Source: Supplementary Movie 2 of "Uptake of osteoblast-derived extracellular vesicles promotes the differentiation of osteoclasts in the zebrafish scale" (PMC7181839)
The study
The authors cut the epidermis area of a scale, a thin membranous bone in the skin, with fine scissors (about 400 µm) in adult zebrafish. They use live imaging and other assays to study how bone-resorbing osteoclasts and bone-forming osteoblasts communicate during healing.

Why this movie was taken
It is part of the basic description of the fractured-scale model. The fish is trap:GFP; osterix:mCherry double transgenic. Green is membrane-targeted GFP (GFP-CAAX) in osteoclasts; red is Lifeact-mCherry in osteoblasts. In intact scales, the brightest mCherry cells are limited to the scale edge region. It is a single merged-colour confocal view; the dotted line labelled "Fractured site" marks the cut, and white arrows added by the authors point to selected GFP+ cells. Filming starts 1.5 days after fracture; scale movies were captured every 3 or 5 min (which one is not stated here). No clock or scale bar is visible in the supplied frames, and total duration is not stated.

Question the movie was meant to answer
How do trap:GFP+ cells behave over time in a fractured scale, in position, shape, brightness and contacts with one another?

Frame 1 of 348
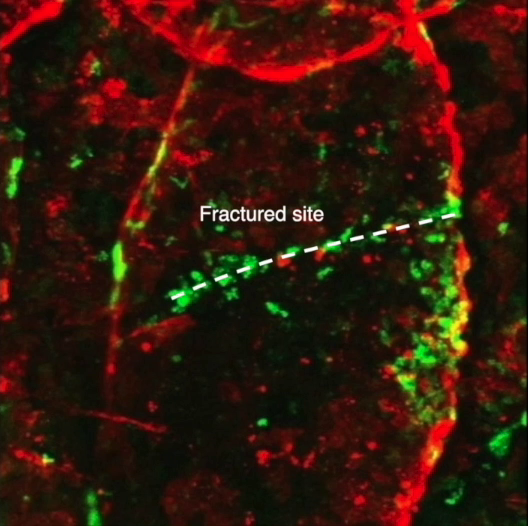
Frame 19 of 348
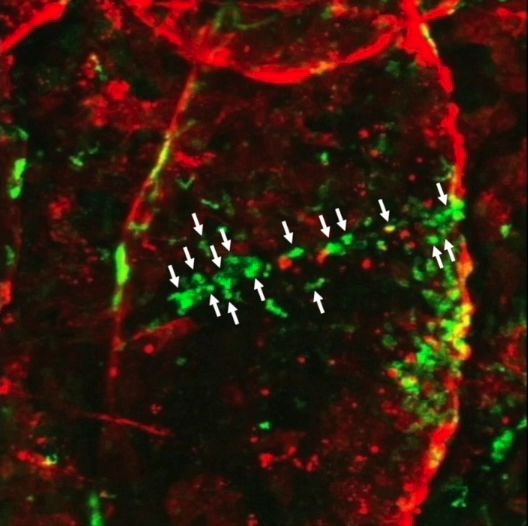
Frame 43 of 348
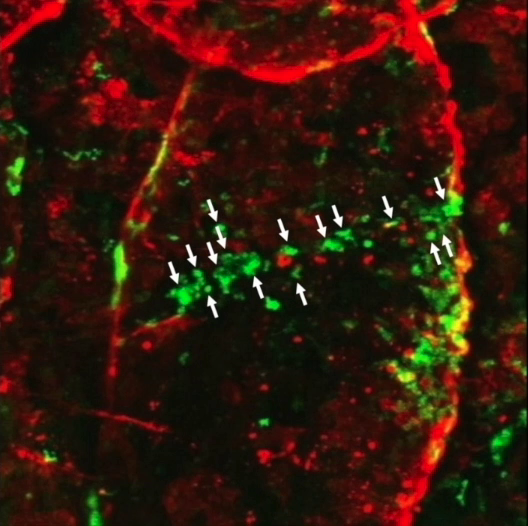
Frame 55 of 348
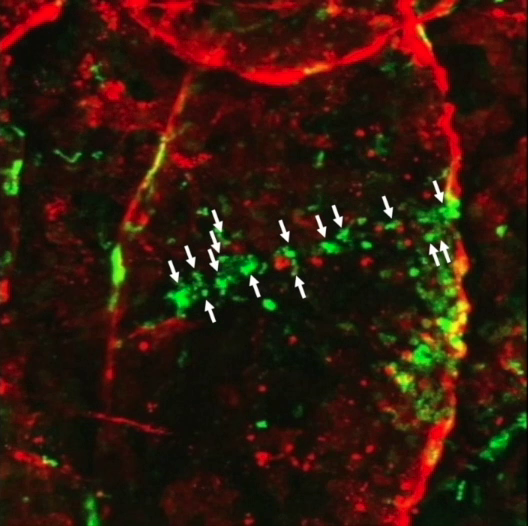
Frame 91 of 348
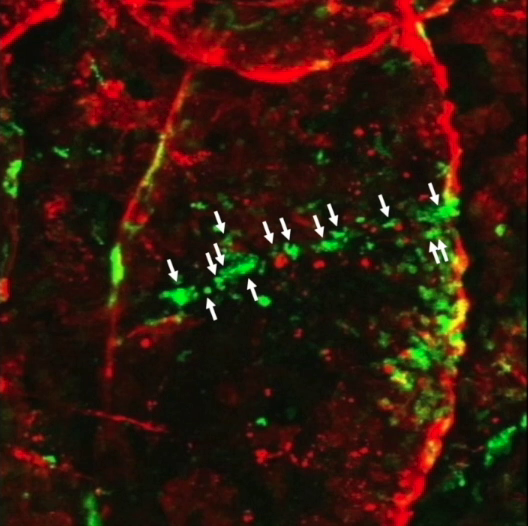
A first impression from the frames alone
An apparent patrolling cell moves inward along the cut, turns back toward the rim, and never clearly joins. Seen: the cell starts below the cut between mid-cut and the inner group, moves inward until about frame 163, and from about 219-308 lies progressively nearer mid-cut again. It stays a short way off the chain and cycles through round, branched, bent and lobed shapes. The notes recorded the shape cycles and failure to join but not the return leg. Inference: it may survey along the damaged edge as a distinct state, for example a non-fusing precursor or a trap-expressing macrophage, or it may crawl on another surface of the scale. Identity through the crowded middle frames is probable, not certain.

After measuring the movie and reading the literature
One green cell crawls out and turns back
In one film of a healing zebrafish scale, one green osteoclast-lineage cell that the authors did not mark crawled along the cut, turned around and recovered most of that distance while ending nearer the row of fusing cells, and it had not visibly fused when the film ended.

What the reading most needs is missing: depth, membrane contact, identity markers and the cell's final fate cannot be had from this merged view, and Movie 1 was viewed but not tracked. The claim is therefore about one cell in one movie.

That cell is real and is one cell. The movie holds about 57 distinct time points, each shown for six frames. Its outline overlaps the previous one at every step, an independent tracker follows it throughout, and magnified views separate it from a dimmer companion.

It first stays nearly still and compact, then crawls inward along the cut for about 45 pixels, lingers around frames 177-213, becomes multipolar, and travels back at similar speed, recovering about 88% of the distance along the cut. Tissue shifts sideways by at most half a pixel, so drift does not make the turn. It does not return to its starting place: in two dimensions it recovers only about a third of its displacement, because it also moves towards the cut. Its distance to the drawn cut line falls from 40 to 10 pixels, about 6 of them tissue movement. The approach is uneven: the gap to the chain narrows to 9 pixels, widens to 19, and ends at 11. It never visibly merges, but the film ends with it close, so 'never joins' means 'not yet'.

The best reading is ordinary: a motile, unfused cell of the osteoclast lineage. The paper already says migrating trap:GFP+ cells fuse at the cut and that type-2 cells are motile. Searching or pre-fusion behaviour is inferred.

Patrolling is undecided. Only 1 of 6 tracked movers in the field reversed. Matched random walks seldom give such a return, which speaks against plain wandering, but the test was chosen after seeing the track and ignores borders. Contact could have caused the turn, yet a neighbour within 4.5 pixels was found at only 2 of the 7 time points of the turn itself. An unmarked Movie 5 cell also turns, but runs well past its start, so it is a looser match.

The source text and figures read neither mark nor plot this path. Lateral movement of non-resorbing osteoclasts, mobile macrophages in medaka and mobile-with-immobile fusion are known. What is left as new is one trajectory. The useful next test is depth-resolved tracking of many unfused cells, with nuclear and macrophage markers, until each fuses or leaves.

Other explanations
Probabilities overlap; several can hold together.
1. Drift, focus or identity swap: under 3%. Against: checks.
2. Turn caused by contact or a boundary (companion cell, inner group, osteoblast bar): about 25%. For: a dim object lies within 4.5 px at 7 of 12 time points t20-31, and the gap to the chain widens after the t42 approach. Against: only 2 of the 7 time points of the turn itself (t29-35) have an object that near; some are probably the cell's own fragments; linking levels as high at t41-43 and t54-56 were not followed by a reversal along the cut. Membrane contact untested.
3. Stable non-fusing patrolling state: about 7%. For: two close approaches without merger. Against: net closing distance, film ends, no marker, n = 1.
4. trap-expressing macrophage: about 15%. For: undifferentiated medaka macrophages stay motile. No macrophage marker here; untestable.
5. Crawling in another tissue layer: about 15%. No depth data; untestable.
6. Osteomorph or fission product: about 3%. Present from frame 1; no parent fission seen.

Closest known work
Nearest, opened: PMC7181839 (source): same system, motile type-2 cells and migration before fusion at the cut. Left as new: one tracked in vivo trajectory with a reversal, in 1 cell.
PMC6443987 (passages opened): mouse; non-resorbing osteoclasts loosely attached and moving laterally along bone. Differs: mature mouse osteoclasts, no wound, no out-and-back track in the passages read.
PMC7657398 (passages opened): medaka; macrophages patrol, undifferentiated ones stay mobile, ctsk+ cells slow down. Differs: RANKL-induced embryos, no fracture.
PMC7589811 (review, passages opened): more than 60% of fusions join a mobile and an immobile partner; finding a partner takes time. Differs: mostly in vitro.
PMC6221100 (opened, searched words not found; search abstract only): fusion partners may select each other.
PMC10879286 (one passage opened): zebrafish scale fracture; no motility data found with the words searched.
PMC7938889 and PMC5482982 (search abstracts only): osteomorph fission; osteoclasts moving while resorbing.

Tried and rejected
Drift as the cause of the reversal. Identity swap. Constant distance from the cut: rejected. Steady approach: rejected, the gap widened between t42 and t51. Shape coupled to speed: no correlation. Shuffled-step walk replaced by velocity-correlated walks; both find the return rare, both post hoc. A stricter threshold of 140 gave a similar path at the time points printed (every fourth). The comparison tracks include dim debris, so 1 in 6 is rough. The Movie 5 track merges cells early. PMC6221100 search words returned nothing.

